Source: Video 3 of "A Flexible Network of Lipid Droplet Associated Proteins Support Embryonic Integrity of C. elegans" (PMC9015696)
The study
The authors use genetics and live imaging in the nematode C. elegans to ask what SEIP-1, the worm seipin, and other lipid-droplet-associated proteins do in oocytes and early embryos, including in eggshell formation. In earlier work in the intestine, SEIP-1 marked a part of the endoplasmic reticulum around some lipid droplets.

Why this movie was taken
To follow SEIP-1 in newly fertilised embryos inside the uterus of an immobilised adult. Magenta: SEIP-1::tagRFP (hjSi434, ubiquitous promoter, so signal is not limited to embryos). Cyan: GFP::PH(PLC1δ1) (itIs38), a plasma membrane marker expressed in the germline and embryos. Grey: bright field, showing embryo positions. The caption calls the embryos wild-type; the related still figure used seip-1 mutants carrying this transgene, so the exact background is uncertain. Single merged panel, spinning disk confocal, one image every 5 s; printed clock runs 0 to about 29 min 56 s. Scale bar 7 µm.

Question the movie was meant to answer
Where are SEIP-1-labelled structures relative to the plasma membrane in newly fertilised embryos, and does their position or number change over time?

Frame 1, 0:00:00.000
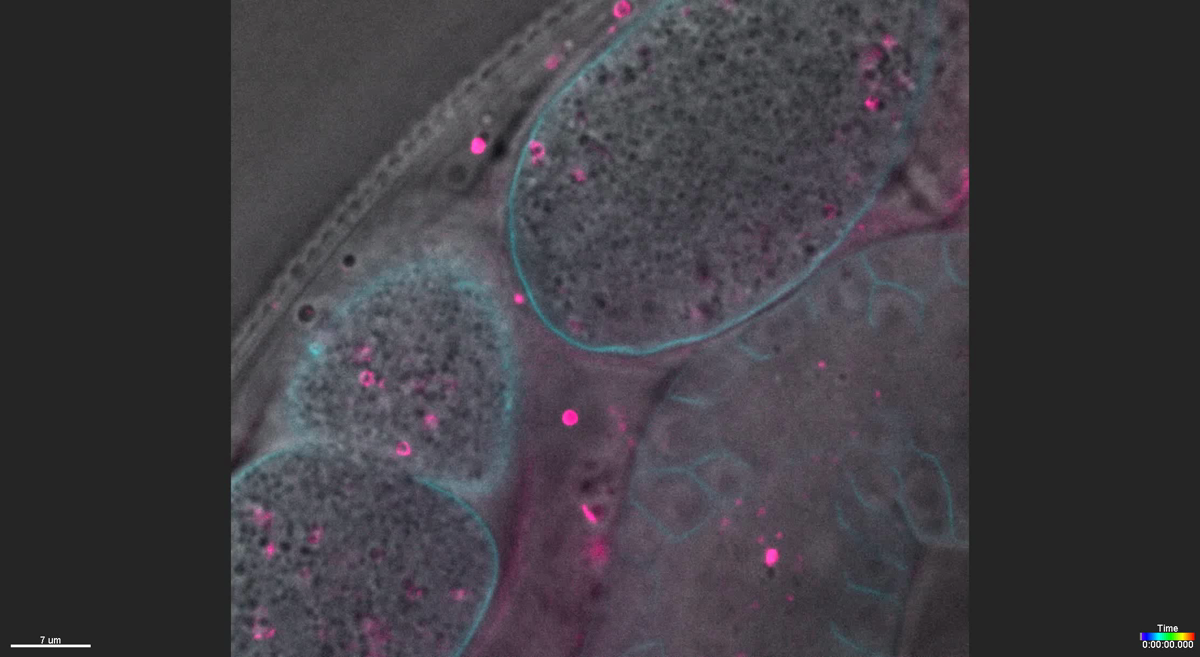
Two eggs, probably one-cell embryos, lie in the mother's uterus between her body wall and the gonad, where GFP::PH outlines a honeycomb of germ cells. GFP::PH binds PI(4,5)P2 and so marks each embryo's plasma membrane. From other work, cortical granules fuse with the membrane at anaphase I of meiosis, then a lipid-rich permeability barrier forms during meiosis II (PMC5603424). Seipin is an ER protein that helps build lipid droplets, so the movie asks whether SEIP-1-marked compartments sit inside the embryo, reach its surface or disappear.

The uppermost embryo is a smooth oval. The lower egg is deeply pinched into two lobes: membrane cuts in from both flanks, but for about 7 µm between them none is visible and granular cytoplasm looks continuous. A furrow part-way across one egg fits best, perhaps pseudocleavage, the transient contraction of the one-cell cortex; two eggs with a sloping contact is the alternative. The lobe facing the uppermost embryo has a hazy, speckled membrane.

SEIP-1 surrounds a few compartments, rings roughly 1 µm across with unlabelled cores; most cytoplasmic granules, likely yolk and lipid droplets, lack a coat. They lie in the outer few micrometres of the uppermost embryo, but also deep in the lower egg. Solid spots outside are probably maternal.

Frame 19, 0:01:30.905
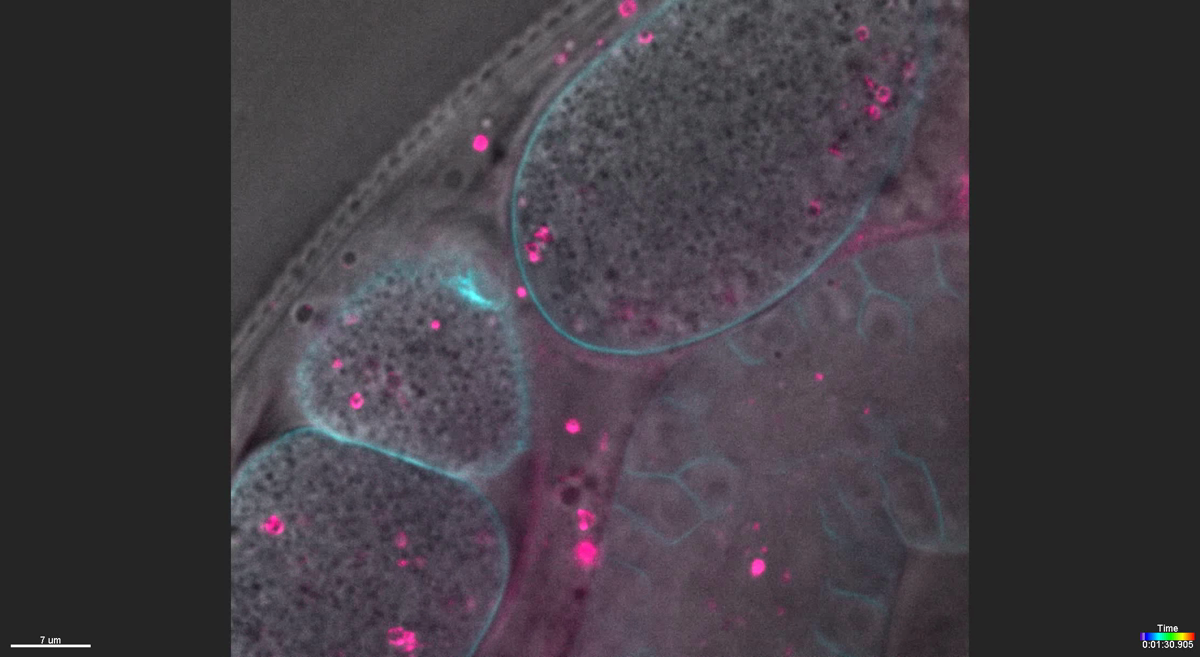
The lower egg's furrow closes across this section: the membrane gap in its neck shrinks and is gone by about 0:15, leaving a continuous GFP::PH line between the two lobes. Closure within seconds suggests a constriction still tightening, although a slight change of plane could complete the line. If this is pseudocleavage, one egg only looks like two cells here. The sharp contact now makes two separate eggs look plausible, but the open neck at the start argues against that.

The lobe facing the uppermost embryo reorganises its surface: GFP::PH builds up at one site, faint at about 45 s, distinct by 60 s and a bright, streaked patch by 90 s. Folded or stacked membrane would give such a gain; in other one-cell embryos the cortex contracts strongly before and during pseudocleavage (PMC2323969). SEIP-1 does not accumulate in the patch. Polar body extrusion is not excluded, but no chromosomes are labelled.

SEIP-1 rings are mobile. Within 30 s, several gather just inside the uppermost embryo's membrane and stay there, while others shift deeper, probably carried by streaming. Rings enter and leave focus, so a change in number cannot be claimed, and none visibly fuses with the membrane.

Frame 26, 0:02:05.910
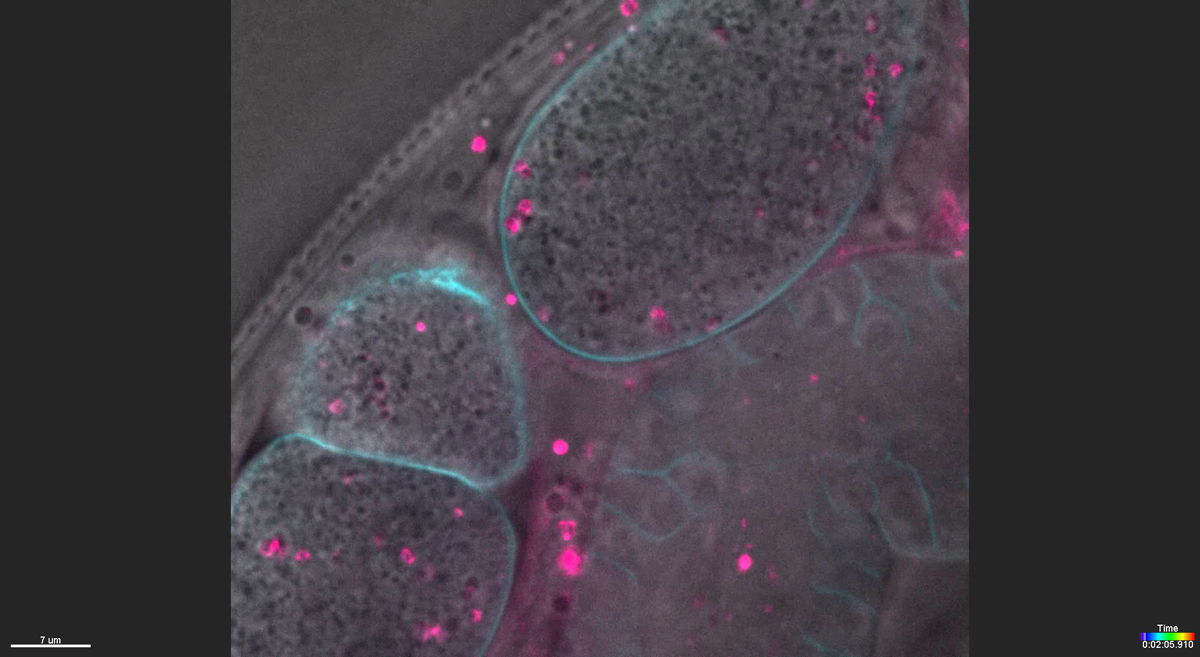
The GFP::PH-rich membrane on the lower egg's rear lobe now lies along its outer cortex as a band several micrometres long. It was a compact patch until about 100 s, then lengthened along the dome facing the body wall by 125 s. Ruffled membrane may be spreading, as expected of a strongly contracting cortex, but this lobe's flank and corner sharpen at the same time, so some of the lengthening probably reflects a sloping surface coming into profile. No rounded body pinches off, so polar body extrusion remains unproven. The furrow membrane between the two lobes stays continuous in this plane.

The same focal change probably explains why this lobe's brightest SEIP-1 ring dims while a faint cluster with dark centres becomes clearer deeper inside. Its compact bright spot stays in the cytoplasm, and SEIP-1 still avoids the GFP::PH band.

In the uppermost embryo, the grouped rings spread into a short row just beneath the membrane, two nearly touching it. They keep their outlines, so this is repositioning near the cortex, with no sign of fusion or release.

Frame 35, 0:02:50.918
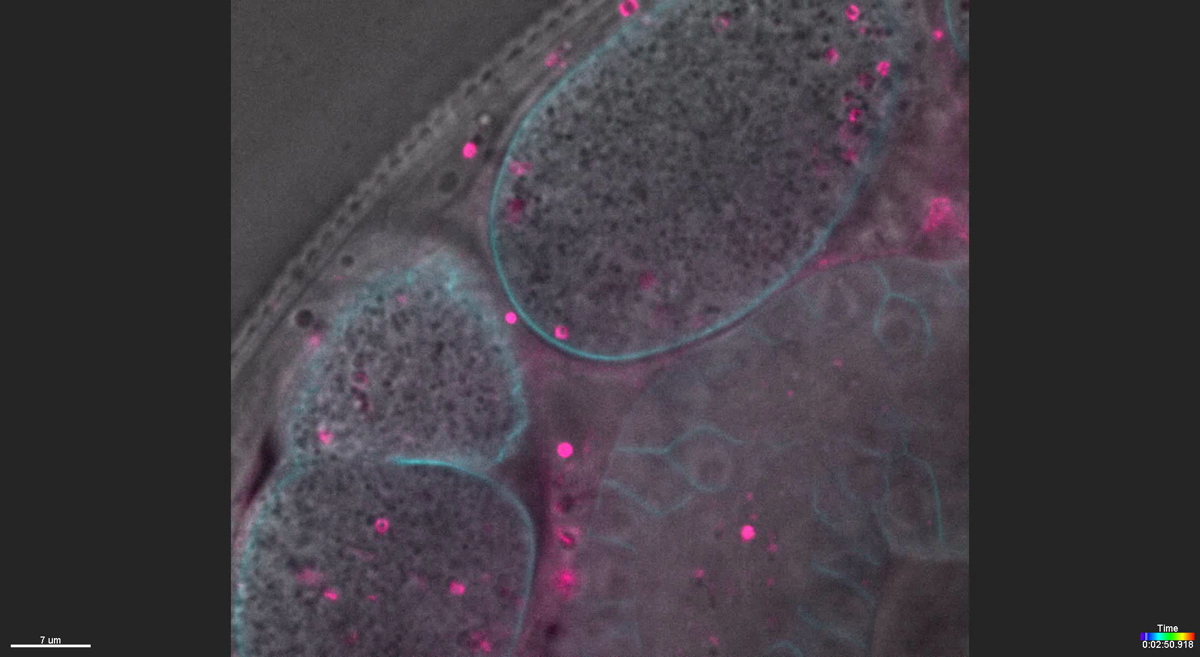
The lower egg's furrow begins to let go. The GFP::PH line across its neck thins from about 2:20, and by 2:40 a gap has opened on its body-wall side, with granular cytoplasm continuous from one lobe to the other; the gonad-side half stays sharp. A membrane that completes itself and reopens within minutes fits pseudocleavage, which retracts, better than cytokinesis or a contact between two eggs.

Part of the change is focus or rolling. The rear lobe's bright membrane band weakens by 2:30 and is nearly gone by 2:40, much of that lobe's outline becomes hazy and more pointed, and maternal SEIP-1 beside the egg also blurs. Loss of the band is therefore not good evidence that its folds disassembled.

SEIP-1 compartments persist through this. The rear lobe's dark-centred cluster remains recognisable while its compact spot fades, and a crisp ring appears in the other lobe, probably entering focus. In the uppermost embryo, whose membrane stays sharp, the subcortical row breaks up and dims, while another ring settles just inside the membrane nearby from about 2:20. Cortical positions look transient, with no visible fusion or release.

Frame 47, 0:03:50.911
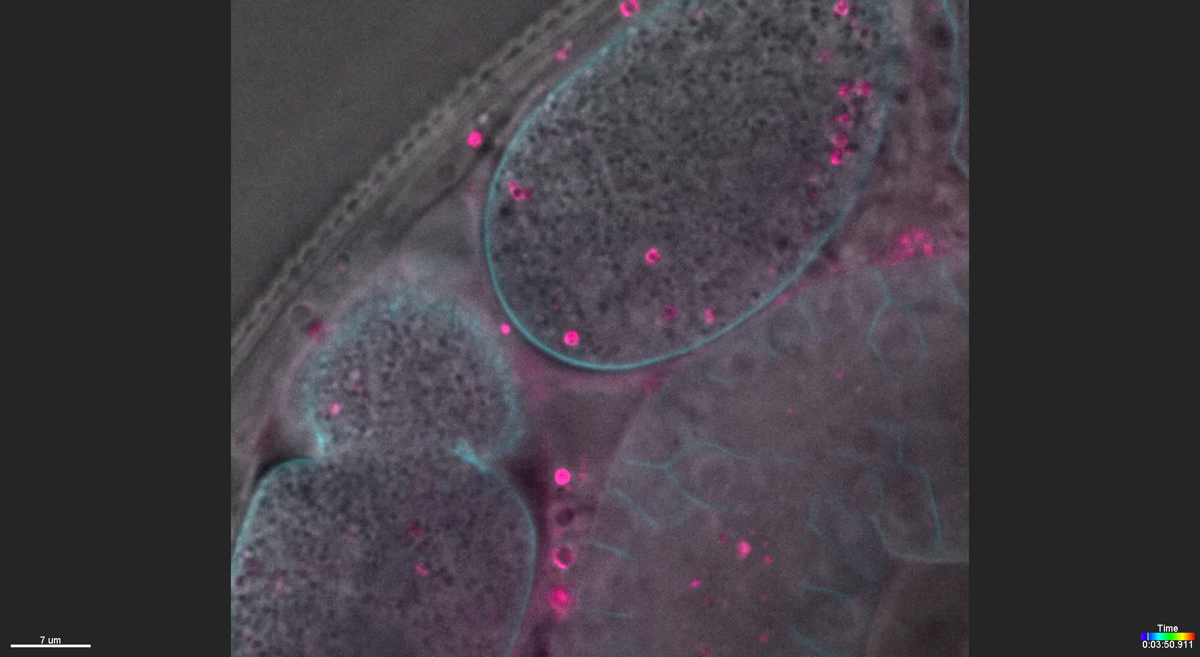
The lower egg's furrow is relaxing. The open part of its neck widens steadily from 2:50 as the remaining GFP::PH line shortens toward the gonad-side flank. By 3:50 only two inward notches remain, roughly 12 µm apart, with granular cytoplasm continuous between them, and the rear lobe rounds up and loses its point. Regression without division is what pseudocleavage does: in other one-cell embryos the furrow relaxes as the two pronuclei meet in the posterior half (PMC2323969). The rear lobe's membrane stays rough and the other lobe's smooth, as expected if the rear lobe is the anterior, more contractile half. Neither pronuclei nor myosin is labelled, so squeezing by the uterus could still contribute.

SEIP-1 rings fade from both lobes, including the dark-centred cluster, probably because they leave focus; none collects at the furrow. In the uppermost embryo they become clearer: several line up a few micrometres inside the flank at its rear end, and another sharpens deeper from about 3:00. They persist as discrete coated compartments, and none visibly merges with the plasma membrane.

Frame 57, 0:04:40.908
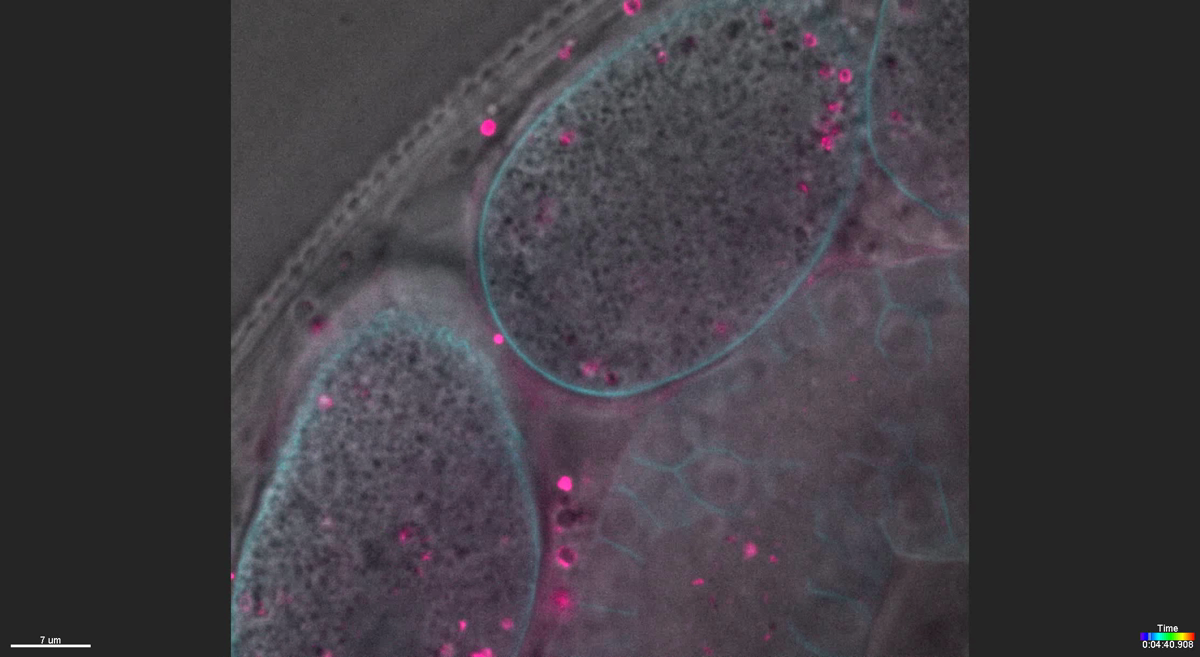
The lower egg finishes retracting its furrow and becomes a single tapered cell. Its cytoplasm broadens across the neck, the body-wall-side notch flattens by about 4:20, and the opposite notch, still lined by a short GFP::PH fold at 4:35, is gone by 4:40. This furrow cut right across the section and then vanished in about two minutes without dividing the egg, which is the behaviour of pseudocleavage; in a companion wild-type movie from this study, another egg in the uterus pinches completely and reopens in the same way. The egg is therefore probably past meiosis and approaching first mitosis, older than its smooth oval neighbour.

SEIP-1 compartments come through the reshaping: a pale spot near the rear flank stays visible, and deeper rings sharpen from about 4:10. None collects at the closing fold. The uppermost embryo keeps its row near the rear membrane while several deeper rings leave view. Beside it, a granular neighbour, egg or oocyte, comes into view with its own SEIP-1 compartment.

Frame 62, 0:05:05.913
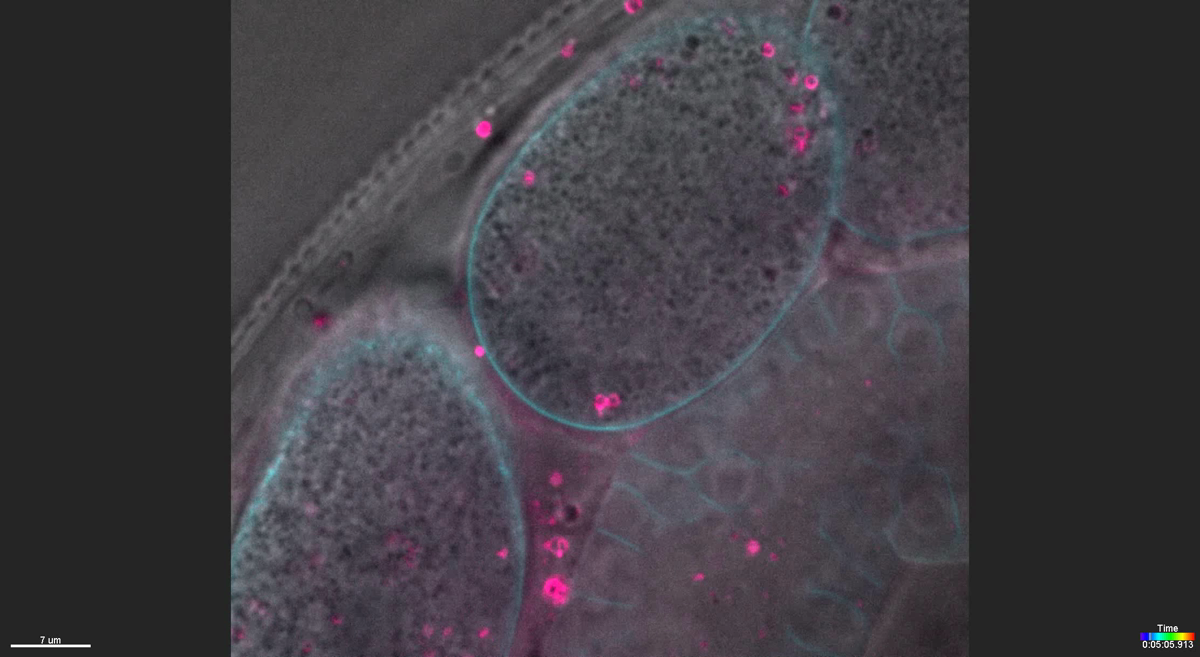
The mother is probably squeezing her eggs along the uterus. The uppermost embryo slides about 3 µm toward the lower egg while the body wall and gonad germ cells hardly move, so this is real egg movement, not stage drift. Its granular neighbour follows, pressing a broader front against it. The driving muscle is not resolved, and pressure from the incoming egg could suffice.

The uppermost embryo's SEIP-1 row travels with the end facing this neighbour, and its lower cluster stays about 2 µm inside the membrane while sharpening into touching rings. This suggests the compartments are largely carried with the embryo, though one on the body-wall side may drift slightly closer to the surface. None visibly fuses.

The lower egg keeps a smooth, tapered outline, supporting the single-egg reading. Its GFP::PH becomes speckled along the flanks, suggesting small membrane folds or a grazing section through a textured surface. Its deeper SEIP-1 rings fade, return by 4:55–5:00, then fade again, as expected from focus changes rather than turnover.

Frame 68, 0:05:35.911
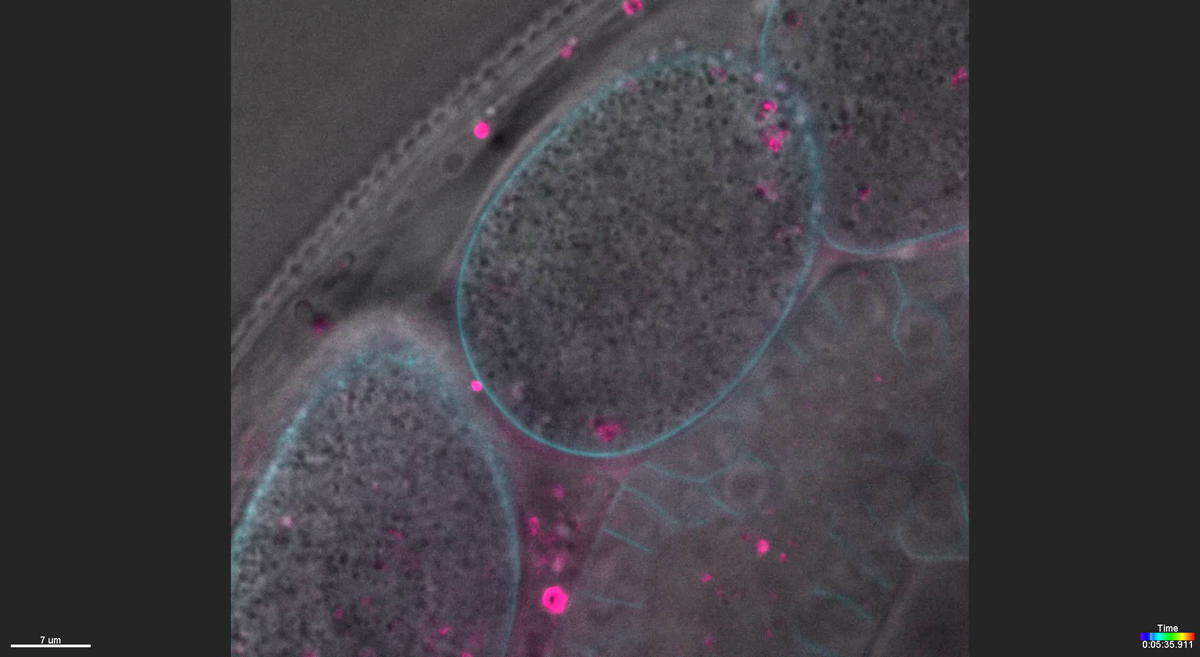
The uppermost embryo keeps sliding along the uterus, advancing a further 2-3 µm toward the lower egg while the gonad barely moves. The granular neighbour presses in behind, and more of its own SEIP-1 compartments come into view.

The embryo's SEIP-1 compartments do not all travel equally. The leading-end cluster stays about 2 µm inside the membrane, although its crisp rings blur from about 5:20. The gonad-side row keeps its depth but lags behind the slide, ending 2-3 µm nearer the rear. This qualifies my earlier view that compartments are largely carried with the embryo: slight egg rotation or cytoplasmic flow could explain the lag. A solid SEIP-1 spot on the leading flank moves with the surface, so it may be attached there, inside or outside.

The body-wall-side ring nears the membrane, then fades, while a rear ring pales from about 5:20 as pale beads appear along that rim. Without visible fusion, focus loss remains likelier than release, and the beads' identity is uncertain.

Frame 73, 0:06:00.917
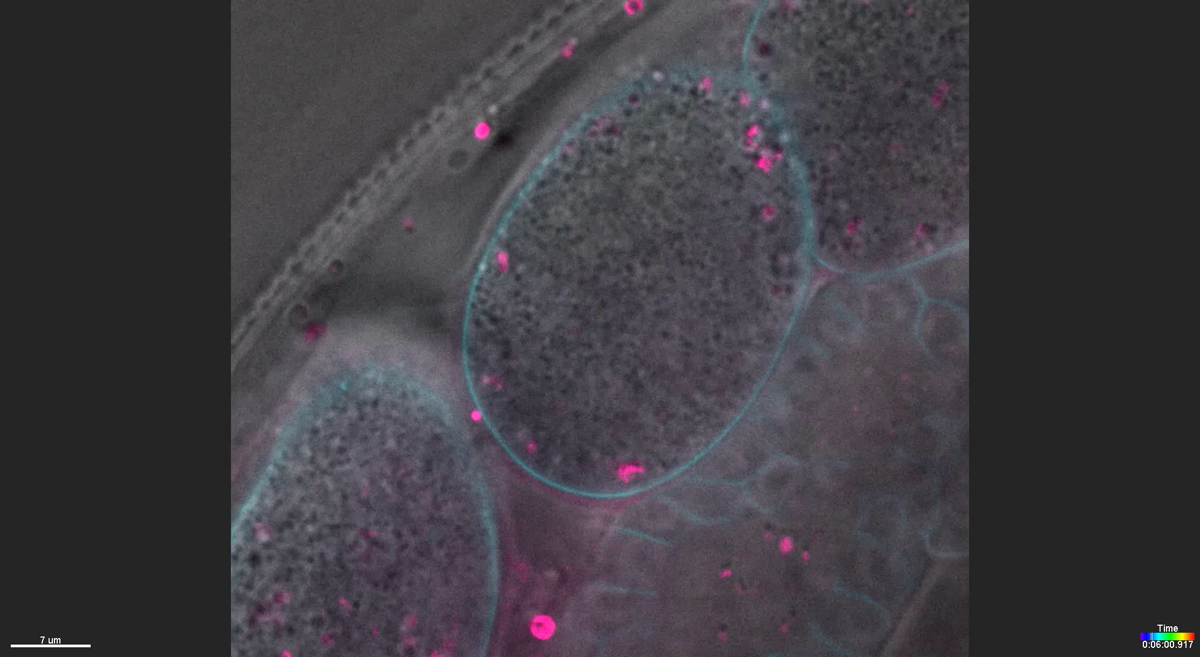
The chain of eggs keeps moving along the uterus, and the lower egg now moves too. The uppermost embryo's leading end advances about 3.5 µm and its rear about half as far while its width stays at about 27 µm, so its visible section lengthens by about 1 µm. It may be stretching, although a changing optical section would do the same. The lower egg's tip retreats about 2 µm ahead of it, and the granular neighbour follows behind. The body wall stays still, but the gonad is pushed about 2 µm aside.

In the uppermost embryo, the leading cluster and the row near the rear now travel with the egg, so the earlier lag was not sustained. Pale compartments just inside the body-wall flank become SEIP-1-bright, and another appears there by 5:55–6:00 as the leading cluster sharpens. Their timing suggests focus or slight egg rotation rather than new formation. Most detectable compartments in this section, about four in five, lie within 3 µm of the membrane, an outer rim that makes up only a third of its area, so this embryo holds a cortical population.

The solid leading-flank spot stalls after 5:55 while the embryo continues, weakening the case for firm attachment. No fusion is visible.

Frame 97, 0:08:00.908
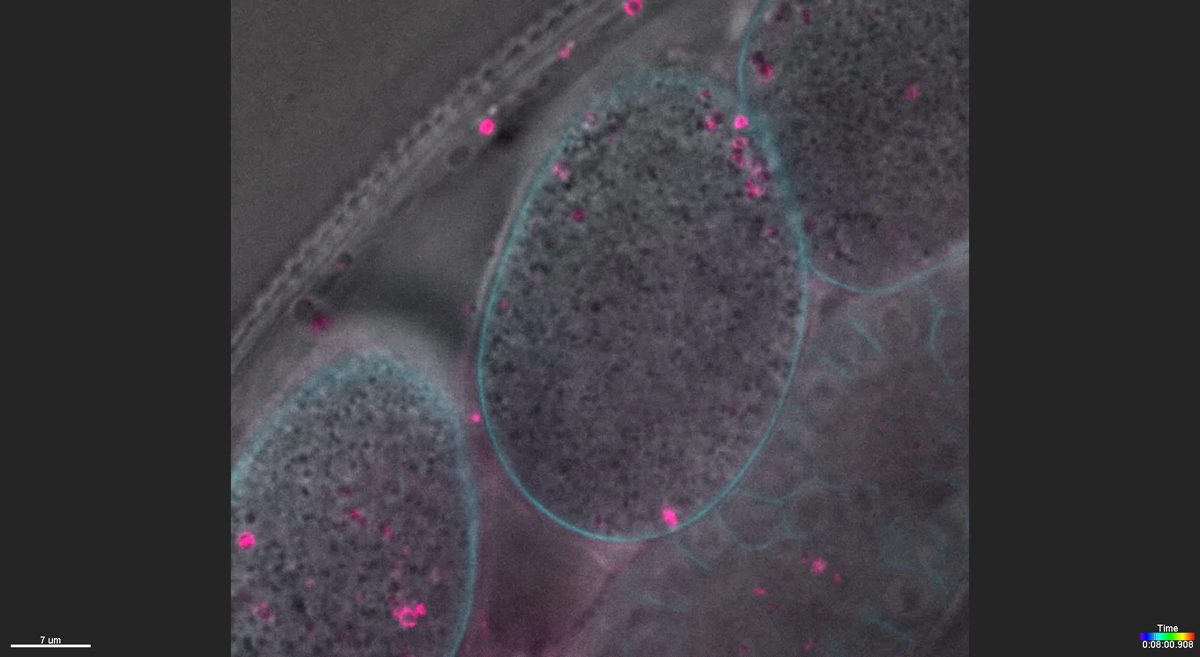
The uppermost embryo is still being deformed as it moves along the uterus. Its leading end advances about 2 µm by 6:20, nearly pauses for a minute, then creeps 1-2 µm further, while its rear moves only about half a micrometre. Its section ends about 6% longer with no loss of width, and the section's area grows by about as much, so tilt into a longer section is at least as likely as stretching. No furrow forms.

Its SEIP-1 compartments stay cortical: nearly nine in ten of those detected lie within 3 µm of the membrane and none deeper than about 6 µm. The row facing the granular neighbour persists as distinct rings, one nearly touching the membrane. The leading cluster fades at 6:40-7:00; a compact bright body then appears nearby and ends about 1 µm from the membrane, perhaps the same cluster turned or a different one. A body-wall-side group brightens, then vanishes by 7:40 without visible fusion, so focus loss remains likely.

The solid spot by the leading flank stays put as the membrane slides past, so it is outside the embryo and probably maternal. The older lower egg differs: its deep SEIP-1 rings sharpen again, showing that not all compartments are cortical.

